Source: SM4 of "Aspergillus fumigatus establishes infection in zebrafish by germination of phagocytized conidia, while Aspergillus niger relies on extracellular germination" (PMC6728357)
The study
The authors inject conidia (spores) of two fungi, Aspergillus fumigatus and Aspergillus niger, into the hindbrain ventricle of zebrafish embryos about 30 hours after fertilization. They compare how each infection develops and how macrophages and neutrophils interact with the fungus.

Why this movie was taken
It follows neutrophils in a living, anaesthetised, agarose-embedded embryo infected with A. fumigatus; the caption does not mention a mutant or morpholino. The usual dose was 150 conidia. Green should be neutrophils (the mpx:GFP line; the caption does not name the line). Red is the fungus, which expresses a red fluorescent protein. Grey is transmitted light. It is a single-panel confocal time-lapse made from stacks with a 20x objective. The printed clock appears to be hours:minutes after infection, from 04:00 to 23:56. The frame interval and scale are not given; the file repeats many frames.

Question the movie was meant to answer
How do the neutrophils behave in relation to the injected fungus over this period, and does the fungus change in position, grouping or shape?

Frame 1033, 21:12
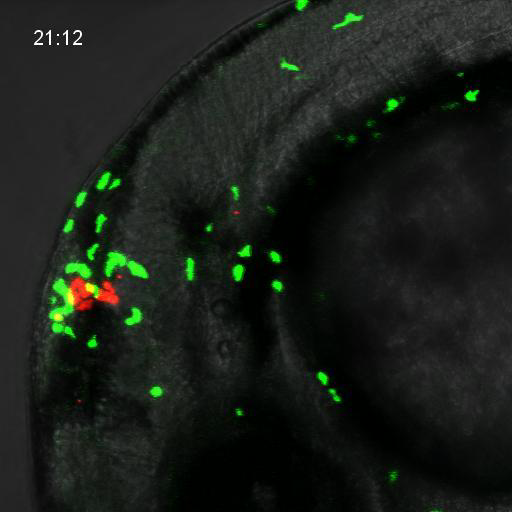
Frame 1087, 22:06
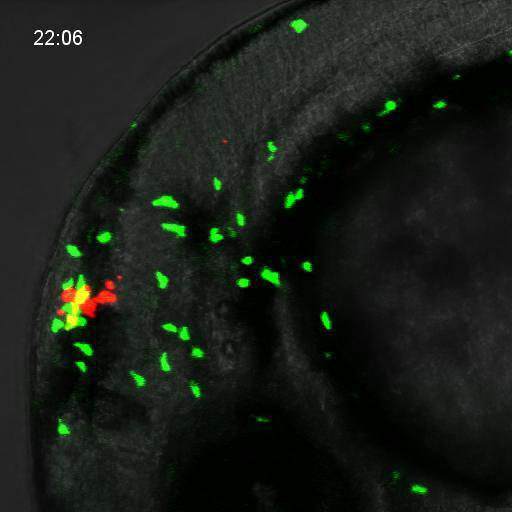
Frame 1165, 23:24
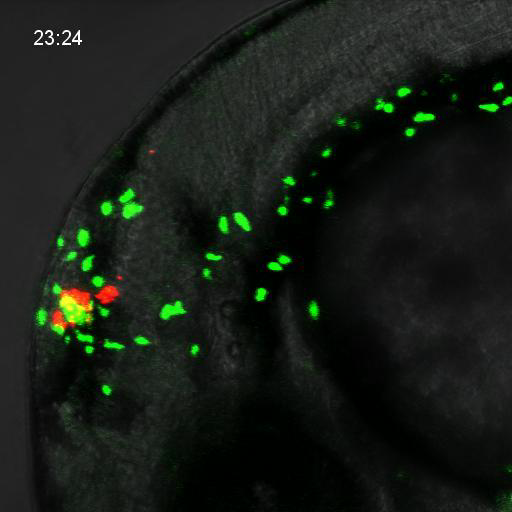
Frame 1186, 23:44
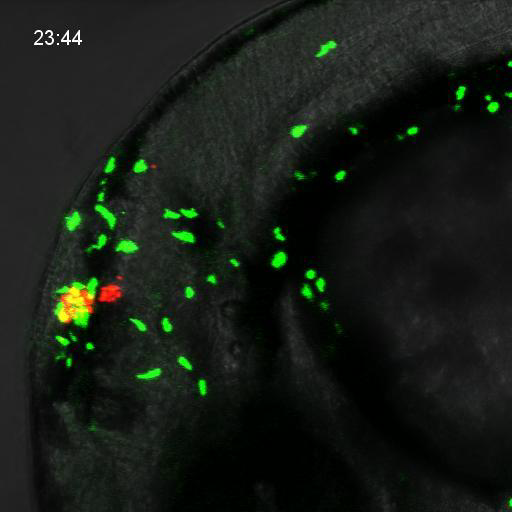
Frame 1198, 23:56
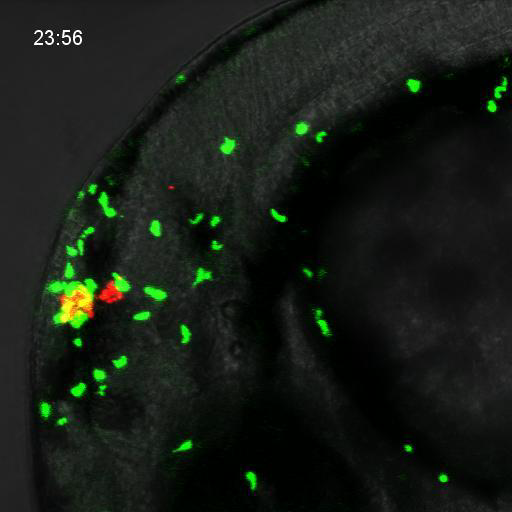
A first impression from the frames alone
The fungal mass enlarges while neutrophils cover it, but the neighbouring exposed lobe does not. Seen: from 20:10 to 23:30 the combined fungal signal grows, all in the dorsal part where mpx:GFP overlap becomes sustained from about 21:30. The ear-side lobe stays similar and receives only short visits. No distinct hyphae are visible. Inference: swelling or early germination exposes wall sugar and retains neutrophils. Alternatives are spores carried in, spores rising into focus, or signal spread through several phagocytes. Growth and cover rise together, so which comes first is open.

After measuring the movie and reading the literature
Fungal clump enlarges under neutrophils, cause still unresolved
In one infected zebrafish embryo the red signal of one of two fungal clumps roughly tripled in area while neutrophils covered it and its neighbour stayed the same size, but part of that rise is a lump moving back into focus, and true fungal growth could not be tested from the movie.

What cannot be settled comes first: the movie holds projected, display-scaled frames, so fungal volume, viability and wall sugar exposure are untested, and the two-clump contrast has one example in one embryo.

A hindbrain injected with red A. fumigatus spores was followed with green neutrophils. By 20 h the fungus formed two neighbouring groups, and the first reader saw the dorsal one enlarge under neutrophils while the ear-side one did not. That contrast is real in the displayed images. Dorsal red area went from 404 to about 1,290 px between 20:10 and 23:30; the ear-side lobe stayed near 350-430 px. Overlap after 21:30 was 0.69 against 0.07, and from 20:40 the dorsal part was the more covered in 10 of 10 windows. Green leaking into red is a poor explanation.

Several results go against the wider reading. Before 20:20 the ear-side lobe was the more covered in 12 of 13 windows without enlarging. The dorsal rise starts near 19:45, when a blurred lump that had almost vanished at 17:04-18:40 returns to focus and joins the rest. Cover begins to rise slightly earlier, near 18:54. The area drops by about a quarter at 22:12-22:36 and again at the end.

Is it growth? Peak signal is 1.6-1.8 times that at 4 h, depending on the mask, and sharpness is steady after 20:20. But intensity doubles in 1.22 h, faster than the whole-field 2.66 h in an embryo lacking phagocytes. SM3 rises at a similar rate (1.52 h) with no germination seen by the authors. In SM9 neutrophils mass on one cluster with only a weak red rise. Gathering, focus and spreading must contribute; growth as a substantial part is about even.

The reader may have missed something. At 23:02-23:14 one curved red thread, up to 23 px long and almost wholly on green, projects from the mass, swings about 20 px and disappears. It appears too quickly to have grown in view. It may be a germ tube or a neutrophil process filled with red material; resolution does not decide.

The paper's text, captions and Figs 3, 4, 6 and 7 do not report these events. They do show that live, not heat-killed, spores keep neutrophils raised at 24 h, and hyphae emerging from a macrophage at 30 h. PMC6091969 already links germination to neutrophil recruitment. This is an unreported, single, unproven instance of a known relationship.

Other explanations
1. Return to focus plus spreading, no net growth (about 40%). For: lump fades and returns; swings of about 270 px in half an hour; the earlier, faster 12.75 h rise. Against: peak exceeds the 4 h level, though the 4 h clump may have been overlapped or clipped; steady sharpness after 20:20.

2. Spores brought in by unlabelled macrophages (about 5% as main cause). For: the lump moves in and the lower-left spot merges. Against: loose red elsewhere looks far too small after 20:30 (by eye; not counted). Out-of-focus supply cannot be excluded.

3. Colour or compression artefact (<5%). Weak short-term link; the thread is bright in red alone.

4. Thread identity: a germ tube beside or inside a neutrophil, or a thin phagocyte process packed with red material (about even). It goes from about 4 to 18 px in 2 minutes; at about 1.24 um per px (inferred from the Fig. 6A bar, if uncropped) this far exceeds the paper's mean of about 21 um/h, so it was uncovered or swung out, not grown in view. Its width matches that of a lone spot (4-6 px), so it is resolution-limited. A shape detector fired as often in early frames, so identification is by eye.

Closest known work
Nearest: PMC6091969 (passages opened). Zebrafish, A. fumigatus: germination drives neutrophil recruitment and killing, macrophages hold germination back, germinated spores lie inside phagocyte clusters, fungal area measured daily. Same: germination linked to neutrophils at phagocyte clusters. What is left as new: only a minute-scale record of one clump enlarging under cover beside one that does not, n=1, with growth unproven.
PMC8986117 (passages opened): phagocyte clusters, germination and invasive growth scored by day; no minute-scale cover of one clump.
PMC6746390 (abstract only): spores pass from neutrophils to macrophages, beta-glucan dependent; relevant to moved red signal.
PMC8053999 (abstract; opened at a check but the passages returned were only references): macrophages fold Candida hyphae; a lead for the moving thread only.
PMC10849972 (abstract only): macrophages restrict spore swelling and germination.

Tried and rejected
Automatic thread detector (residue after opening the red mask): fired at 0.1-0.4 per frame in early frames as often as late, so rejected. Boxed growth rates in SM12: hyphae cross box edges, values 0.2-2.9 h, rejected as a local growth standard. GFP-negative dorsal area: onset fit hit its search limit, with only a slight slope (about 16 px/h), so by this fit nearly all the enlargement lies in pixels that also carry GFP; this fits growth under cover but also fits red spread through phagocytes. The neck split is unreliable near 17:20-17:30, when the dorsal mass is almost invisible. SM2 and SM7 were not opened.

